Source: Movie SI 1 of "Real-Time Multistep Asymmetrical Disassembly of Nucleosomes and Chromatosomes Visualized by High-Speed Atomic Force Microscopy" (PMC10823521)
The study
The authors film single nucleosomes, rebuilt in vitro from recombinant human histones and DNA, on bare mica in buffer at room temperature. They train a neural network to separate the nucleosome core particle (NCP, the histone core) and the DNA arms from the background.

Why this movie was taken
It shows the segmentation and tracking on an individual nucleosome without linker histone H1. The DNA carries the 601 positioning sequence, with a 200 bp arm on its flexible side and a 100 bp arm on its rigid side. Grey level is AFM height (brighter is higher). Blue outline: pixels used for NCP volume. Blue dot: where the projected DNA traces meet inside the NCP. Red outlines: DNA areas. Orange line: long arm. Green line: short arm. Single panel; the axis numbers are probably pixels. The frame number is printed above; no clock or scale bar. The study imaged at 1 or 2 frames per second; the rate for this file is not stated.

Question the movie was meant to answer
How do the size of the core and the direction of each DNA arm behave over time?

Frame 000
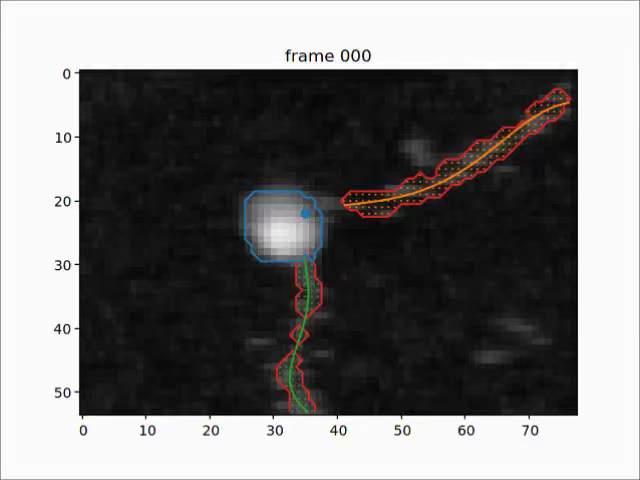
This is a single nucleosome: a histone octamer with, in known structures, about 147 bp of DNA wrapped around it in roughly 1.7 left-handed turns. Histone-DNA contacts hold the wrap together, but thermal motion lets DNA at the entry and exit sites peel off and rebind ("breathing"), which swings the arms and exposes DNA to other proteins. On the 601 sequence, other work finds that the stiffer side usually opens more readily, because it resists bending. Without H1, nothing clamps the two arms together near the core. The movie will test whether the core's apparent volume and the arm directions change together, as unwrapping predicts, or whether the arms simply move on mica.

Here the nucleosome looks intact, with a compact core standing well above both thin DNA arms. The arms leave neighbouring sides of the core at roughly a right angle, and their projected paths meet off-centre, toward the arms' side. That fits a substantially wrapped particle, though one projection cannot give the number of wrapped base pairs. The long arm is gently curved; faint height bridges its gap to the core, so the DNA is probably continuous there. The short arm bends more sinuously and reaches the image edge, so its end may be cut off.

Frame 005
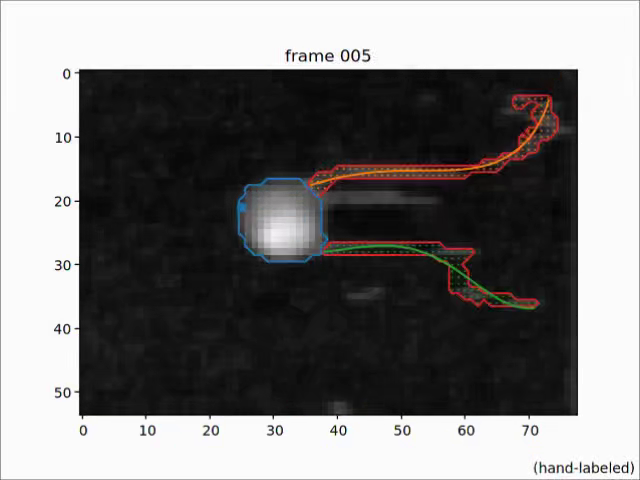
The nucleosome holds its core together while its free DNA arms explore different paths on mica. For the first few frames the arms stay roughly perpendicular or slightly wider apart, with the short arm wriggling. Then, within one frame step, the short arm swings by roughly a right angle to lie beside the long arm. The long arm's base moves around the core in the same sense, although its outer part stays nearby. The short arm's apparent end is now inside the image, supporting the earlier suspicion that it was cut off.

The core stays tall, and its slightly larger hand-labelled outline does not suggest loss of wrapped DNA. Probably the short arm detached from mica and re-adsorbed, perhaps as the core rotated; limited breathing could also contribute. Without H1, no linker histone restrains this swing. Straight, streaky segments suggest motion or tip drag during scanning, and nearly parallel traces make the projected meeting point's jump to the far side weak evidence for unwrapping.

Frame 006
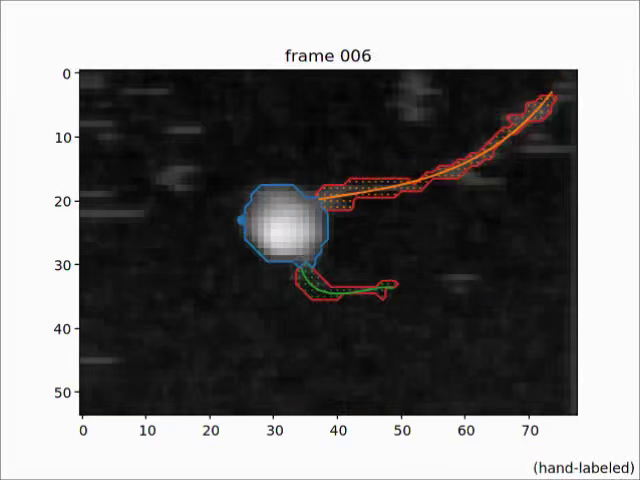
The nucleosome reopens its arms at their bases: the short arm now leaves the side of the core away from the long arm, then curls back to run roughly alongside it. The long arm keeps its exit side and outer position, relaxing into a smoother curve, so most of the change is in the short arm and whole-particle rotation explains little of it.

The short arm's traced length also roughly halves, to a little under half the long arm's, near the 1:2 ratio expected from 100 and 200 bp. Rewrapping that much DNA should enlarge the core, yet it stays tall and its outline is similar or slightly smaller. More likely, motion or tip drag lengthened the earlier trace, so my inference from it that the short arm's end had previously been cut off was weak. Some loose DNA may also be missed now.

The tight bend beside the core is costly for stiff DNA; partial re-adsorption to mica or movement during scanning probably explains it. A small opening at the exit remains possible.

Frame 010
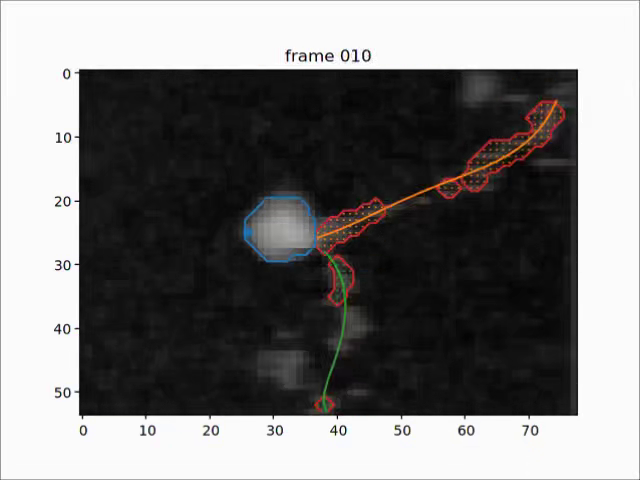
The nucleosome probably loses part of its core in the last step, after its short arm has searched widely. The short arm first swings away from the long arm, becomes only partly detectable, then curls up to meet or overlie it, closing a loop, and finally separates. Thermal motion with intermittent mica binding can explain this; a brief overlap is not evidence of DNA bridging. The long arm keeps its outer end anchored throughout.

Through 009 the core's height varies by only about 1%. At 010 it falls in one step from about 5 to about 3.5 nm (height scale from the study's own recording of this molecule), and its volume is about a third below its earlier average. Tilting, rotation or poor tip tracking would have to strike suddenly in a very steady particle, so real loss of histones and wrapped DNA is likelier, though one frame cannot prove it. In other work an H2A-H2B dimer leaves first, giving a hexasome (PMC6582347), and on 601 the dimer next to the stiffer arm is suspected to go first (PMC9388122). Both arm bases draw together on one side in the same step, so the arms do not simply open apart. A low, compact patch newly lies beside the outer short arm; it could be a released dimer or DNA.

The short arm's long return in the first step suggests that loose DNA was missed at 006, more than I allowed. Its full length now is also uncertain, since the trace spans gaps to an isolated patch at the image edge.

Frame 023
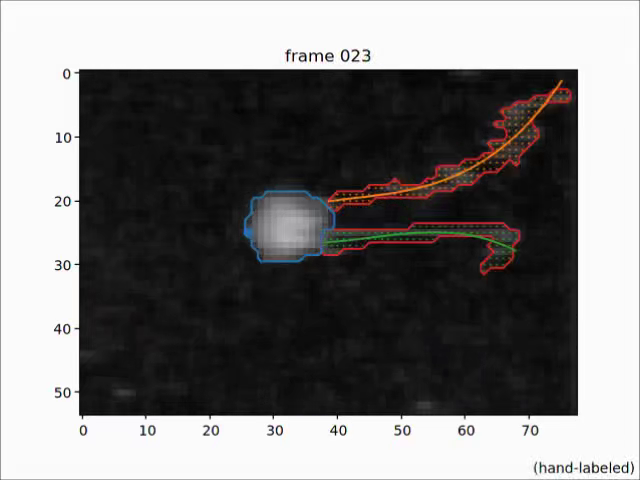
The nucleosome stays in a smaller form: its core holds about 3.4-3.9 nm and roughly 70% of its starting volume, so the loss at 010 was lasting. It rises briefly to about 4.4 nm at 019, when both arms are bundled together, and falls back in the next frame; short-lived rewrapping, tilt or overlapping DNA could explain that. Tilt or poor tracking alone now fits the lasting drop badly. Loss of one H2A-H2B dimer, leaving a hexasome, is the simplest explanation, although height cannot name the histones. In other work hexasomes are unwrapped by 30-40 bp on one side (PMC6582347).

The arms also take a new arrangement. The short arm swings at 014 to the long arm's side and later excursions return there, so the exits lie on average about 50° apart instead of about 90° before the loss. By 023 the arms are nearly parallel. A change at the short arm's exit would explain this, but mica or the tip could also align the arms; the short arm's straight segments follow the scan streaks. The long arm's outer path changes little, so its mica contact probably still anchors the particle.

The short arm's visible length repeatedly shrinks and returns without matching core changes, favouring missed mobile DNA or drag over large-scale rewrapping. The distant arm meeting point reflects near-parallel projections.

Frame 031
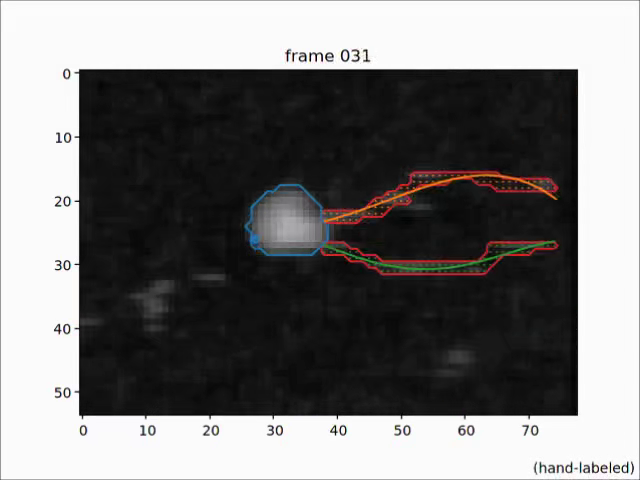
The nucleosome holds its reduced core steady while its free DNA keeps changing path. Core height stays near 3.7 nm and volume near 70% of the start, as expected for a stable intermediate such as a hexasome rather than continuous unwrapping. Both exits stay on the same side. The short arm swings outward, curves back close to the long arm, then withdraws. The long arm holds its outer anchor through most of this, but now its outer part lies nearer the short arm, probably because a mica contact released.

The exits narrow and widen between frames without further loss of core height. That favours small bending or breathing at the exits, or rocking of the core. It also shows that the parallel geometry at 023 was not fixed, so arm direction says little about wrapped turns.

The traced arms are now nearly equal despite 200 and 100 bp of DNA. The 30-40 bp that a lost dimer would free on one side could account for part of this, but some long-arm DNA is probably also mobile, dragged or outside the image. A detached patch recurs whichever way the short arm points, so it may be separate material, making the short arm's longest trace in this interval doubtful.

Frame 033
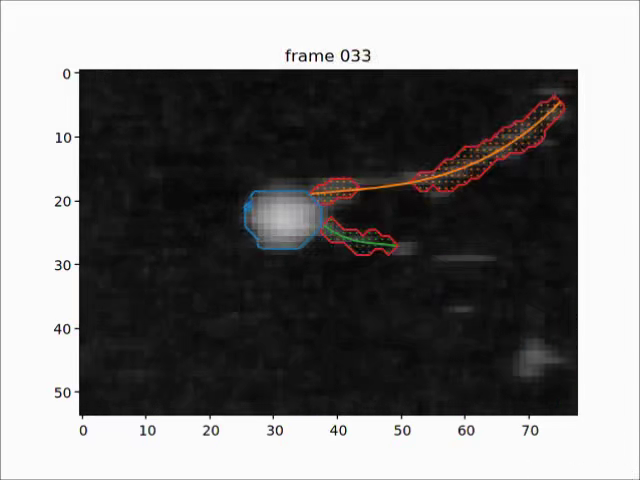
The nucleosome opens its arms into a wide V, then shifts both exits around the core. First the long arm's outer part swings outward, close to where it was anchored earlier. It stays there, so it has probably readsorbed to mica. In the next step both arm bases move around the core in the same sense by a similar amount while their spacing changes little. That favours a small rotation or rocking of the core over peeling at one exit, though the switch from hand-drawn outlines makes this tentative.

The core remains tall. Its slightly smaller outline coincides with that switch, so it is not good evidence of unwrapping.

The short arm is first traced longer than the long arm, then only as a stub with streaks beyond it, probably mobile DNA rather than rewrapped DNA. A compact patch now lies well beyond the stub; reaching it would need nearly the long arm's visible length. This strengthens the case for separate material that lengthened the previous trace.

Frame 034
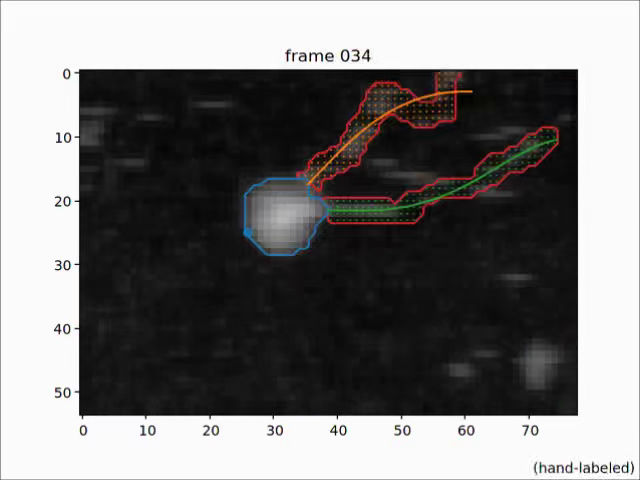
The nucleosome swings both arms the same way while its core keeps the reduced height it has had since 010. As labelled, the long arm releases its outer mica contact, points steeply away and runs to the image edge. The short arm moves into almost the path the long arm has just left. Both exits also turn in the same sense by broadly similar amounts, with little change in their spacing, so rocking or rotation of the core fits better than peeling at one exit.

The short arm is now traced longer than the visible long arm and nearly as long as the long arm was one frame earlier, which is hard to reconcile with 100 bp. DNA freed when the core shrank at 010 could supply part of the extra length, but probably not all, and no further loss accompanies this step. Streaks may have been joined to mobile DNA, or the arm identities may be exchanged: the long arm may have stayed while the short arm crossed it.

The compact distant patch remains although neither arm now points to it, strongly supporting separate material. The broader hand-drawn core outline is not evidence of rewrapping.

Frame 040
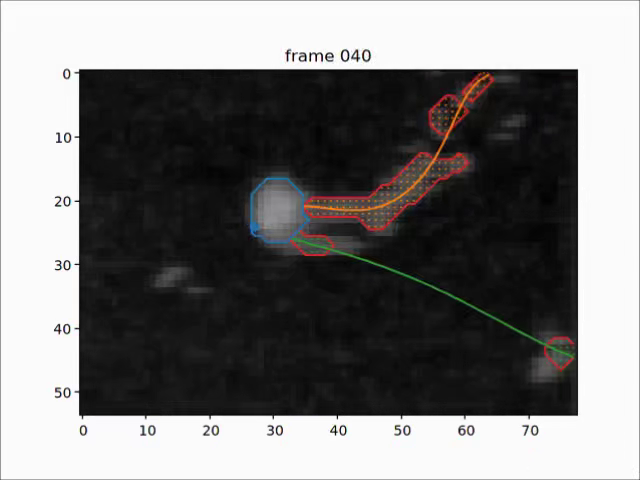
The nucleosome holds a V-shaped arrangement for several frames, then rearranges its arms in the last step as the core becomes lower. Until then, the upper and middle DNA paths flex and fade in places while the core keeps the height it has held since 010, so the arrangement at 034 was persistent, probably held by mica contacts.

As labelled, both exits then turn back, reversing the 034 swing, but the short arm's exit turns about twice as far, so the exits roughly double their separation. The middle path keeps nearly the same bend, with streaks continuing its old course. Crossed identities since 034 are therefore at least as likely: the long arm may have stayed while the short arm crossed and returned. DNA-like patches left on the upper path keep the labelled version possible.

The core is now about 20% below its average height since 010, lower than in any earlier frame, and its volume falls too. Together with the opening of the exits, this makes a second loss of wrapped DNA or histones likely, perhaps the other H2A-H2B dimer; tilting or poor tip tracking cannot be excluded from one frame. The short arm is convincing only as a stub: its trace leaps to the distant patch, which had been shifting independently of both arms, so its apparent length is not released DNA.

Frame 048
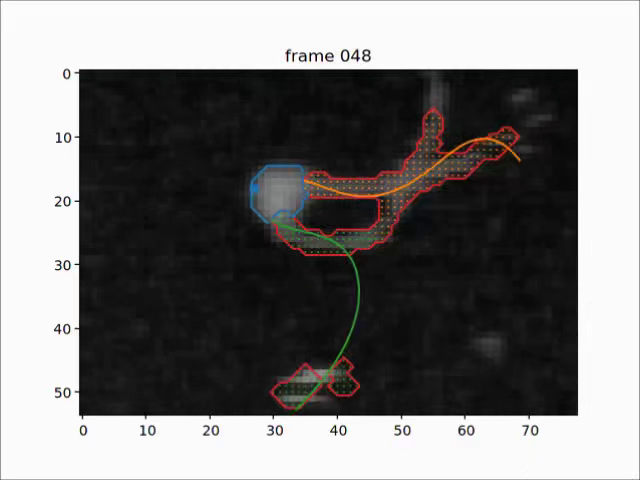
The nucleosome settles at a second, lower level: core height falls to about 2.6 nm by 041 and stays there, with a little under half the starting volume. The drop at 040 therefore began another lasting loss, not a dip. Two abrupt steps with a long pause between them fit loss of one H2A-H2B dimer and then the other, leaving a tetrasome-like H3-H4 particle, though height alone cannot name the histones. Its larger outlines are again the hand-labelled ones.

At the same time the DNA takes up a looped arrangement: the short arm leaves the core, runs beside the long arm and bends up to meet it, enclosing a gap. This contact recurs with only small breaks, so it lasts much longer than the overlap at 009. With no H1 present, mica contacts probably hold both arms in place. Cation-assisted DNA contact is possible, but height alone cannot show that the strands are bound together.

Beyond the junction the DNA often forks. The short arm may cross the long arm and emerge as one branch, or the long arm's mobile end may be caught in two positions during one scan. A crossing would fit the exchanged arm identities suspected since 034. In the last step the short-arm trace leaves the visible loop for a newly arrived patch, so its extra length is not unwrapped DNA.

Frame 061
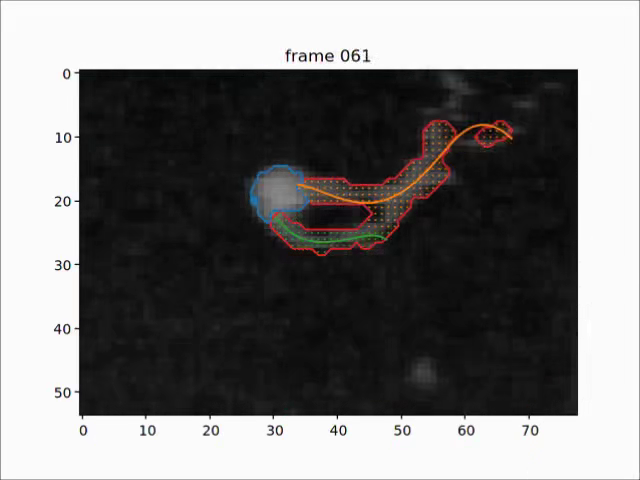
The nucleosome stays in its looped arrangement, with the reduced core, both exits and the arm junction nearly fixed, so mica contacts probably still hold the DNA. The far ends are less secure: the fork first shows two extended branches, then both become broken and streaky as the loop persists. Their tips have probably become more mobile or less firmly adsorbed.

Because both branches recur along similar paths, two DNA ends now seem likelier than one end caught in two positions. The strands could cross or simply touch and separate. The short arm traced only to the junction is roughly half the long arm's trace, but this 1:2 match is weak support for a single flickering end, because a core this small should have freed extra DNA.

The core rises by roughly a tenth, then returns to its height at 048 without a matching change in arm directions, staying close to half its original height throughout. That favours rocking or variable tip tracking within a stable, tetrasome-like state over progressive unwrapping. The short arm's brief lengthening is a false link to the distant, independently moving patch.

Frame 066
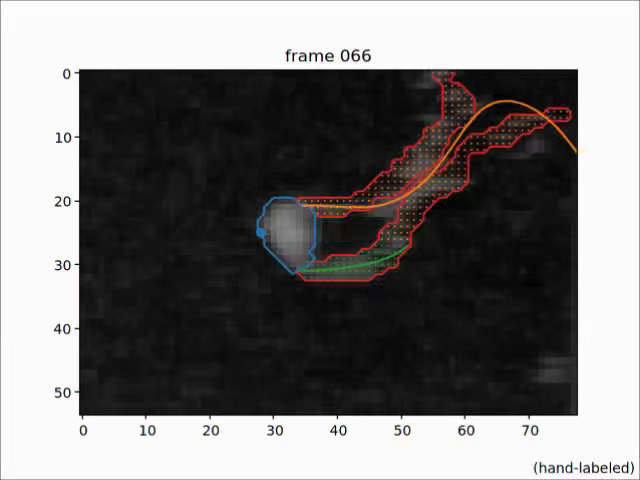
The nucleosome core slides or rocks on mica by about half its width while the arm junction moves much less, so the outer DNA probably stays better anchored. The core moves stepwise toward the short arm's side. In the last two frames it also lengthens along that direction, and both arms leave one side from opposite ends, with their bases farther apart. This elongation shows in the height as well as the hand-drawn outline. Movement during scanning or tilt could cause it; slight opening at an exit is possible, but the core keeps the reduced height it has had since 041.

Beyond the junction, the right-hand branch briefly breaks into streaks, then both branches return and extend. By the end, two strands appear to meet side by side and diverge, making 061's single flickering end less likely and leaving the short-arm trace too short. Whether they cross remains unclear, as do their identities: either pairing makes the labelled short arm longer than its original 100 bp. DNA freed as the core shrank would explain this, and the total visible DNA is indeed longer than at 000; scan drag made one early trace (005) nearly as long, so this is weak support. The long-arm trace now partly runs between branches, so its outer direction is unreliable.

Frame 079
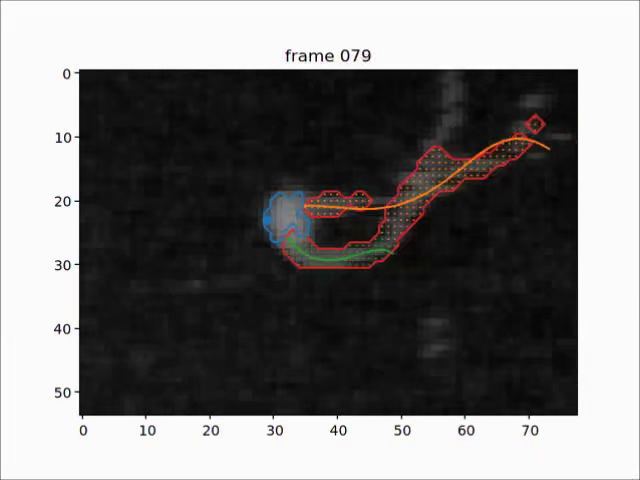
The nucleosome keeps its two-strand loop around a core that stays at about half its original height throughout, with no further drop. Its shape changes more than its height: it is rounder from 067 to 071, then lengthens again in most later frames. Elongation that comes and goes at constant height fits rocking or movement during scanning of a small, loosely wrapped particle better than progressive loss.

In the last frame the labelled short arm's base lies further in along the core's edge, where a lower strip now counts as DNA. Slight opening at this exit would explain that, and in other work the rigid side opens more easily. However, tilt or the switch from hand outlines could do the same.

Beyond the junction the two branches take turns breaking into streaks, probably as each tip loses and regains mica contact. The long-arm trace switches between them, so its jumps in outer direction are not arm swings. Gaps open first between the short arm and the junction, then along the long arm, without moving the loop, suggesting that DNA was missed rather than separated. Finally, the short arm runs smoothly into the outer DNA, strengthening the case that it continues past its traced end.

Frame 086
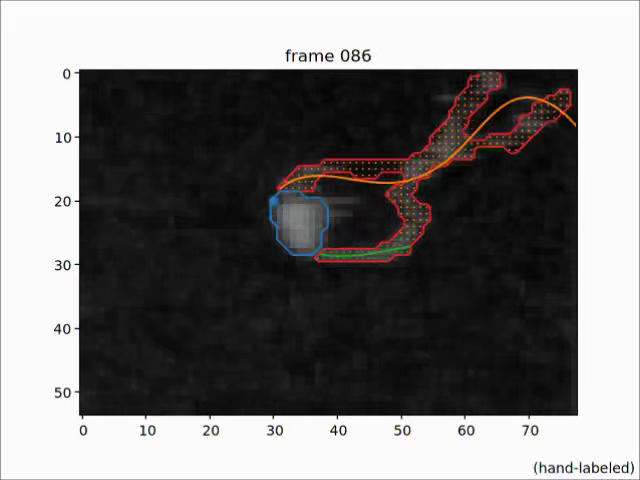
The nucleosome briefly loses visible continuity in its short-arm side, then restores a wider loop. The short arm first gaps before the junction and shrinks to a stub with streaks. Both outer branches persist, and a spur at the junction points back toward the stub, so the missing stretch was probably mobile DNA lifted between two mica-held sections, not broken or rewrapped DNA. Its return along a similar path supports the short arm continuing past its traced end.

The core keeps the same reduced height, about half the original, through these changes. It rounds up just before the end, then lengthens again at 086, and the exits spread to nearly opposite corners, mainly because the long arm's base moves around the core and its inner DNA shifts outward. Core rotation or rocking with partial mica release fits; some opening at the long-arm exit is possible, although height does not fall. The hand outline exaggerates the change: it now includes the lower strip previously counted as DNA, weakening 079's case for short-arm opening. The long-arm trace still runs between the branches.

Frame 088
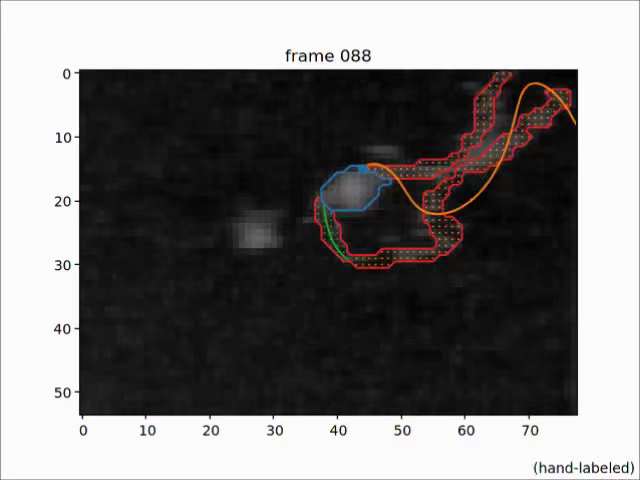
The nucleosome's remaining core probably begins a further loss. In one frame step the core, already about half its original height, drops from about 2.6 to 2.1 nm and loses roughly a third of its remaining volume, while a compact, unlinked particle about 1.7 nm tall, higher than single DNA, appears beside it, on the side away from the loop. On the next step both remain. The coincidence suggests that some histones left the core. Because the two earlier lasting losses probably removed both H2A-H2B dimers, H3-H4 histones are now the likelier candidates, but height cannot identify them, and stray material could have landed just as the core tilted.

DNA gives independent support: a new curved stretch runs from the core into the short-arm side of the loop, probably unwrapped DNA. However, the core has also moved toward the junction and the long arm's inner section has shortened, so sliding or rolling along the DNA could explain part of the change.

The stretched core at 086, which I read as rocking, may have been an early stage of this separation. Both outer branches persist, so mica still holds the DNA; the long-arm trace now strays into the short-arm side and is unreliable.

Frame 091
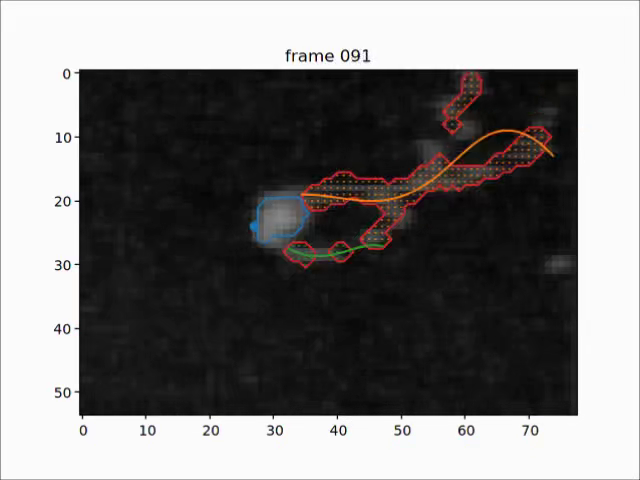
The nucleosome loses its recognisable DNA-bound core for one frame, then shows a core of its previous height joined to DNA again. First the low core moves against the arm junction, almost eliminating the long arm's visible inner section, while the short-arm side curves around it; the separate particle shifts independently. Then the core vanishes and the loop breaks into streaks. In that same frame the unlinked particle becomes taller, from about 1.7 to 2.3 nm, close to the height of a core. Finally, one core of about 2.6 nm sits near that particle's last position, at the end of a restored loop, and no separate particle remains beside it.

The simplest reading is that histones gathered in the particle and the DNA then recaptured it, which would make this loss reversible on mica. Alternatively, the original core moved or was missed during scanning, and unrelated material left. Height cannot establish histone composition. The core returns only to its reduced height, so the earlier losses are not undone. The outer DNA persists throughout, although one branch now has a gap, so mica probably still holds it.

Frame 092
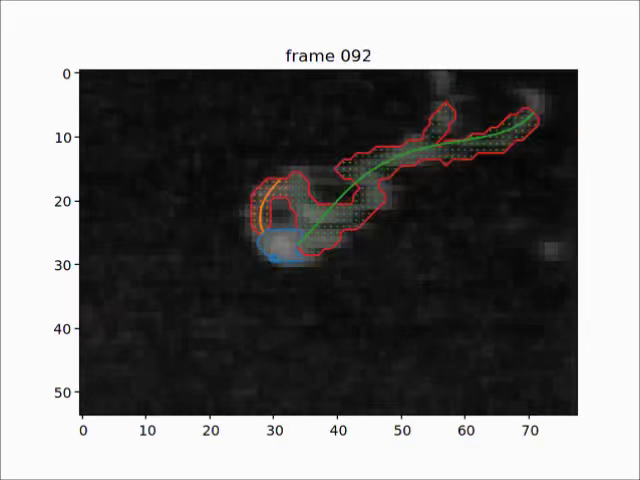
The nucleosome's remaining core shifts and its DNA loosens around it. In one step the core moves by a little under half its width, and a small DNA-height loop appears in the space it has just left. The loop rises from one side of the core, arches over and returns to the thickened DNA on the short-arm side. The core's height changes little, from about 2.6 to 2.4 nm, within the scatter of the preceding frames, and its smaller outline may partly reflect where the labels draw the edge. Sliding of the core along slack DNA, or release of some DNA that was still wrapped, could both produce the loop.

Some of it could instead be the long arm's inner section, bent as the core shifted away from it; a faint streak still links the arch to the outer DNA. Both outer branches persist, and the gapped one reconnects, so the change is concentrated near the core. No separate particle is visible beside the core, so histone loss is not shown. This is weaker evidence of loss than the lasting steps at 010 and 040.

The arm traces are reassigned, making the long arm's apparent shrinkage to a stub a labelling change.

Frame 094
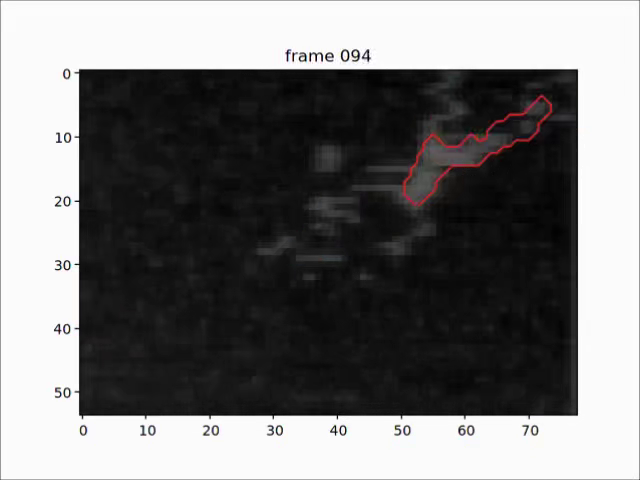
The nucleosome's small core moves along its DNA, then no recognisable core remains for this frame. First the core and its loop give way to a core of about 2.7 nm, its usual reduced height, more than a core's width closer to the arm junction, leaving only a short stub and streaks on the side it came from. The core moving along slack DNA, with the loop taken up or becoming mobile, fits this best; rewrapping is possible.

In the next step nothing on the DNA is taller than its ordinary strand junctions, and the network outlines only DNA. The remaining histones may have left, but a similar disappearance at 090 reversed, so a core moving during the scan remains possible. Unlike then, only a low, small patch lies nearby, which could be a histone fragment or DNA. Broken, DNA-height pieces curve away from the inner end of the outer DNA, possibly released wrap still mobile on mica. The outer DNA stays near its old course, though its branches alternately gap and streak, so mica probably still holds it.

